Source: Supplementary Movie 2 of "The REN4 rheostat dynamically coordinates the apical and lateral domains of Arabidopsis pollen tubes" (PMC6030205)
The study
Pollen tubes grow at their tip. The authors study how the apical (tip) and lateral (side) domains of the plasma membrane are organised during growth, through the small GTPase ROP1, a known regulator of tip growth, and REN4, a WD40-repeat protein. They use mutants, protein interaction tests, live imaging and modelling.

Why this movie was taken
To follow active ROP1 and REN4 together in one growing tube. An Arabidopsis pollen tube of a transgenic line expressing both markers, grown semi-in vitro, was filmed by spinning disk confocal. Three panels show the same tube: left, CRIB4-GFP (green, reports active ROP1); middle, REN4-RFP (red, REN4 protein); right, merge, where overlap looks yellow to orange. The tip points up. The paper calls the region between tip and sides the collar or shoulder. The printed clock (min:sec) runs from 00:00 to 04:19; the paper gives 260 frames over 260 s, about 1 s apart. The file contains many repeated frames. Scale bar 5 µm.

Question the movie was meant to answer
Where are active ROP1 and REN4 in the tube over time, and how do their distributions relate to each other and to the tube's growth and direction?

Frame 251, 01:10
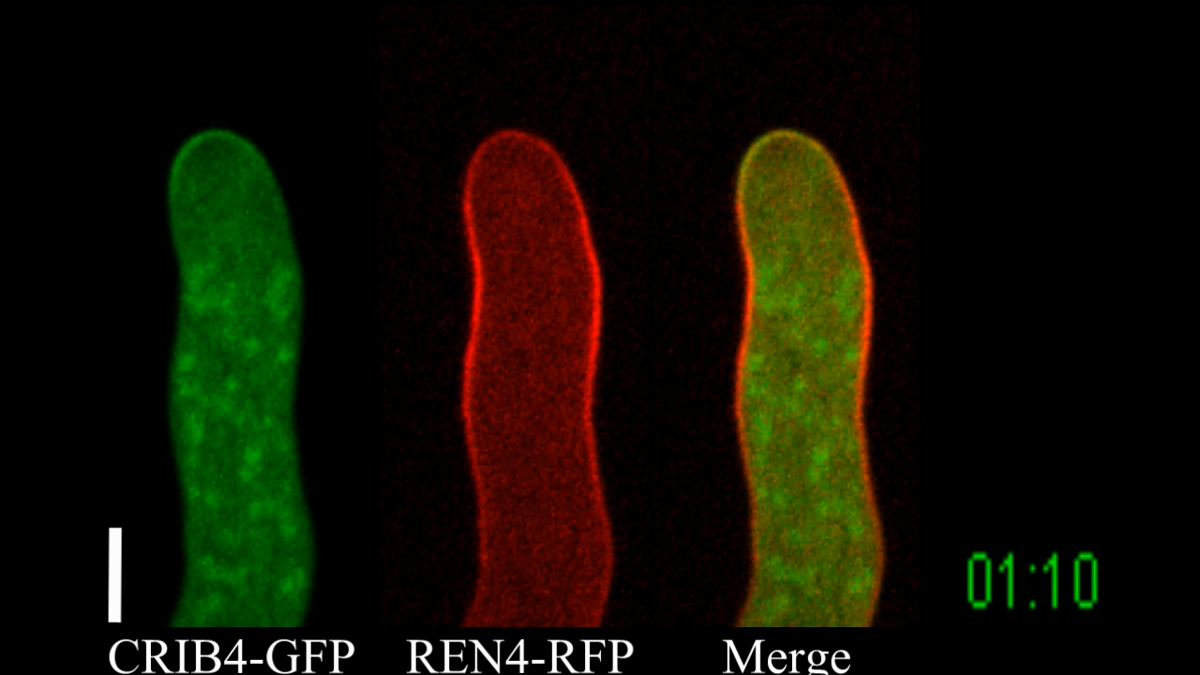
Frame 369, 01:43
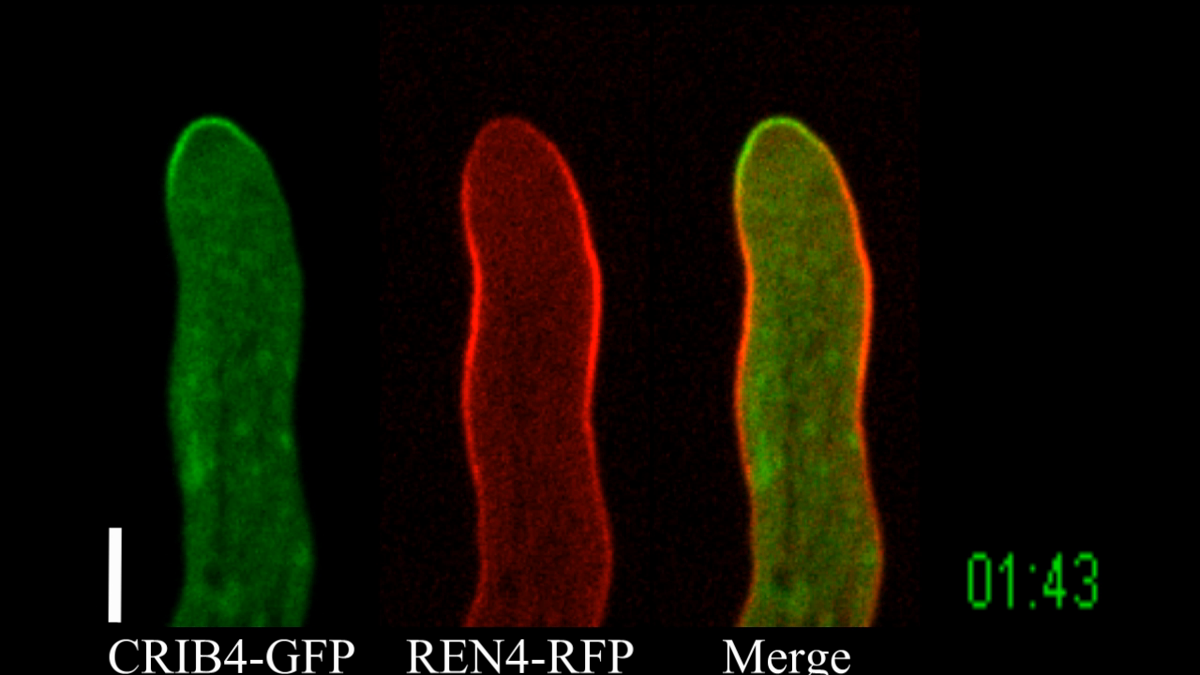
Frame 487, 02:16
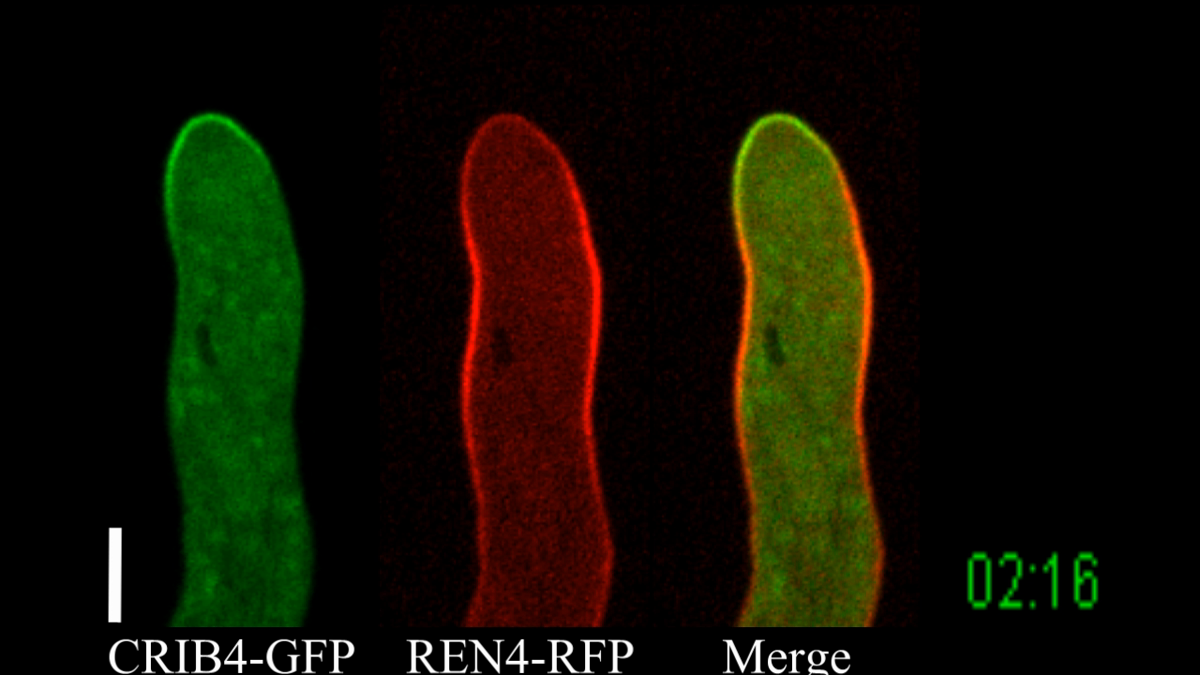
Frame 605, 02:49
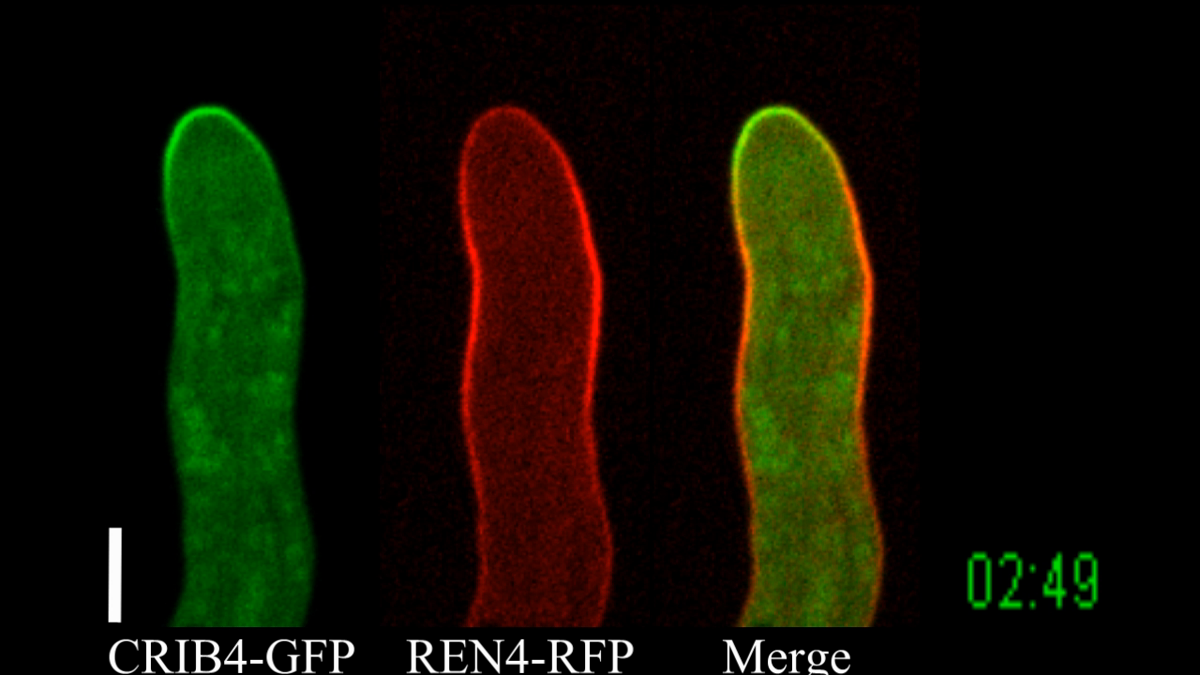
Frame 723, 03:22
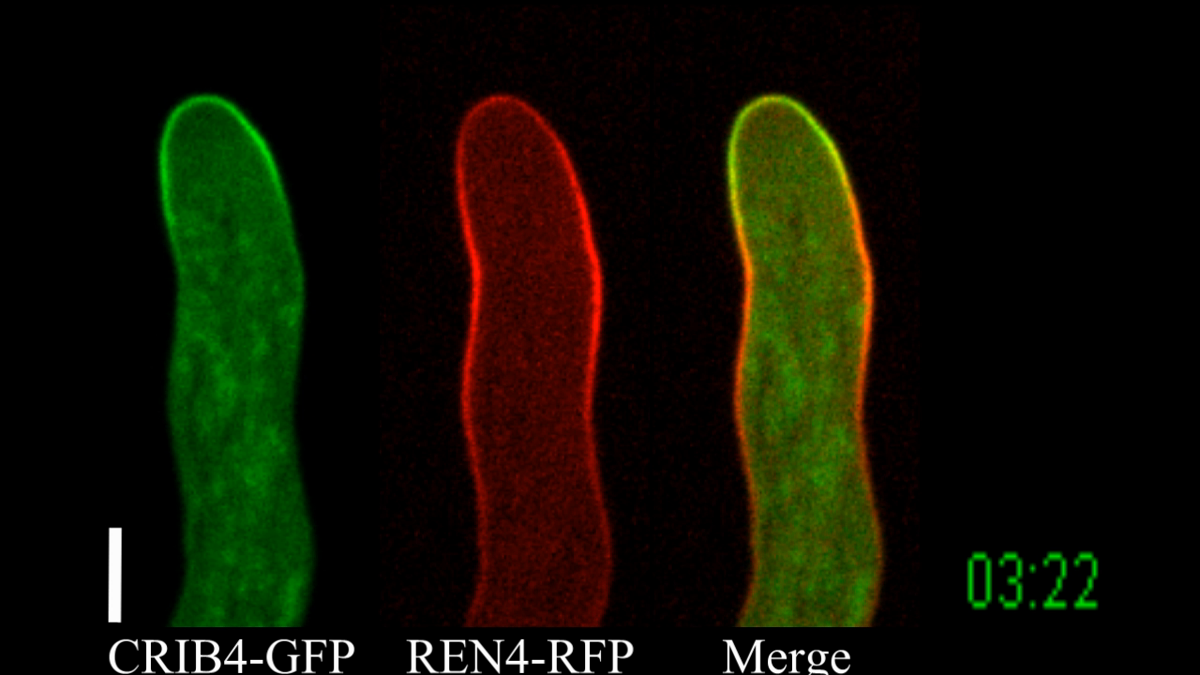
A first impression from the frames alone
Active ROP1 starts to pulse as growth slows and keeps pulsing while the tip is almost stationary. Seen: CRIB4 brightens over the apex at about 00:52, 01:03 and 01:10 while the tube still extends at about 5 µm/min. It then flares repeatedly through a pause of about two minutes in which the apex gains little. The steady rims of 00:00-00:48 and 04:12-04:19 show no such regular train. Known: models of tip oscillation often couple ROP, calcium or wall yielding to growth pulses. Inference: a ROP1 oscillator that runs with almost no extension is probably closed within signalling or trafficking (positive feedback with delayed removal), rather than driven by growth itself. It seems to be released when expansion no longer dilutes or carries away membrane.

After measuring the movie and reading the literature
Two braking pollen tubes pulse at the tip
In the one tube where both were filmed, the growth switch ROP1 and its partner REN4 flash together at the tip 16 times, every 7 to 16 seconds, from braking until recovery; in a second tube REN4 starts a similar train just as growth stops, but other slow periods show no such train.

What cannot be tested here comes first: the movies contain no inert membrane marker, no calcium sensor and no imposed arrest, so the cause of the pulsing is open.

What is seen is clear. The tube brakes from about 5 µm/min to 0.2 and slowly recovers. While it does so, active ROP1 flashes at the apex 16 times between 63 and 222 s. Intervals lengthen from 7 to about 16 s, then shorten to 8. REN4 flashes within one second of it in 15 of 16 pulses. Against a null that allows for smooth data, the rhythm is significant in all three windows of the train, though marginal for ROP1 in each, and in neither colour before or after. The reader's observation therefore stands, with three corrections: the train ends half a minute earlier than stated, REN4 shares it, and the tube is not stationary. The largest flares come while it grows at 0.65-0.8 µm/min.

Focus wobble could brighten both colours together, and the ROP1 cytosol signal does not argue against it. But ROP1 reaches the right shoulder 3-5 s after the pole in 16 of 16 pulses (left: 15 of 16 positive, 1-5 s), while REN4 in the same pixels shows almost no delay, and lateral REN4 is steady. One moving focal plane would hardly do that.

Does it repeat? In a second tube filmed at 1 s, REN4 begins a drifting train as extension stops. Yet this happens in one of that tube's three slow windows, so slow growth is not enough, and a fixed-period test on that train falls short (p=0.08). Saturation hides part of the other windows. In a ren4-1 tube ROP1 pulses in one of five windows, at 5 s sampling, which hints that REN4 is not the pacemaker. The wild-type 5 s movie shows nothing in three windows and could not resolve such pulses.

The reader's inference, a self-contained ROP1 oscillator released by reduced membrane dilution, goes beyond this. Tiny growth steps in every pulse are not excluded.

The paper plots the beads (Fig. 3d, 5d, Supplementary Fig. 4d) and models a delayed ROP1-REN4 endocytosis cycle (Fig. 6d), but in the passages read it describes only the slow rise and fall. The nearest published result opened is calcium spiking in arrested Arabidopsis tubes, about 17 s and slowing down. The match in timing makes this probably a new readout of a known kind of behaviour. What remains new is the joint ROP1-REN4 train in one tube and ROP1's outward lag without a matching lag of REN4.

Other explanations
1) Tip wobble or focus. For: both rims rise together, REN4 cytosol behind the rim falls, fitted edge wobbles; Movie 3's tip visibly moves a few px back and forth. CRIB4 cytosol is NOT consistently opposite: in phase at 62-110 s (r0=+0.92), +0.38, then -0.38. Against: CRIB4 reaches the shoulders 3-5 s late in 16/16 (right) while REN4 does not; lateral REN4 flat; quiet during fast growth. About 0.12 as whole cause; may add to amplitude, especially of REN4.
2) Illumination or camera. Against: REN4 cytosol and lateral REN4 move opposite to the rim (r0 -0.56 to -0.82). Below 0.02.
3) A small growth step in each pulse (the reader's refuter): not cleared. For: at 62-165 s, tip-speed bumps lead REN4 flares by about 4 s (r about 0.7). Against: oscillatory tip position is only 0.24 px SD (9 nm) after 95 s and its phase to the flares changes after 165 s. But the fit is partly confounded with rim brightness, and net advance is about 60 nm per cycle at 95-165 s and nearer 190 nm at 165-222 s, so steps could hide. About 0.4.
4) The paper's delayed-endocytosis cycle of ROP1 and REN4 (Fig. 6d). For: makes repeating joint cycles without needing growth in each; cytosolic REN4 rises about 1-2 s out of phase. Against: it has REN4 advancing from the flanks after ROP1, whereas here REN4 rises over the whole dome within 1-2 s; one ren4-1 window still pulses. About 0.15 as pacemaker.

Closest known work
Nearest opened: PMC5853864 (Damineli 2017). Same: steady growth has weak or no oscillation; on arrest or slow growth, tip spikes of 17.2 ± 5.0 s that start fast and slow down more than 2-fold; oscillation argued not to require growth. Differs: calcium, sampled at 4 s for the quoted fluxes, not ROP1 or REN4. Here the period also shortens again as growth recovers, and pulsing begins at 2.6 µm/min, which that paper would class as growing.
PMC6030205 (source, opened): plots the beads and models a delayed ROP1-REN4 cycle; lacks the fast train as a result.
Abstracts only: PMC5853307 (commentary), PMC6092427 (lily spatial oscillator, about 39 s), PMC5371762 (lily calcium follows growth). ROP activity oscillating ahead of growth in tobacco (Hwang 2005) is remembered, searched for and not found in the open set, so not compared.
Left as new: the 7-16 s joint pulsing of CRIB4 and REN4 in one braking tube, and the outward lag of CRIB4 but not REN4.

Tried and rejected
Clipped contours (Movie 3) replaced by checks. Shuffled-null results are superseded: with the AR1 null, apparent WT (24 s, growing) and early ren4-1 (22.5 and 36 s) periods vanish, and Movie 3's CLC1 or lateral 'periods' are not used. CLC1 does show an 18 s component at 28-62 s in Movie 3 (p=0.002), about two cycles on a steep trend, and none during the REN4 train (p=0.23), so clathrin pulsing is not claimed. My earlier statement that cytosol in both colours opposes the rim was wrong for CRIB4 and is withdrawn. A tip jump at 18 s, in the quiet period, looks like drift. Movie 3 lateral REN4 is saturated, so its flatness is no control. Plain tip-edge wobble is biased by rim brightness; the fit in a check only partly removes this, and no synthetic steps were injected. False-colour decoding of Movies 4 and 5 assumes the colour scale. A check returned nothing.

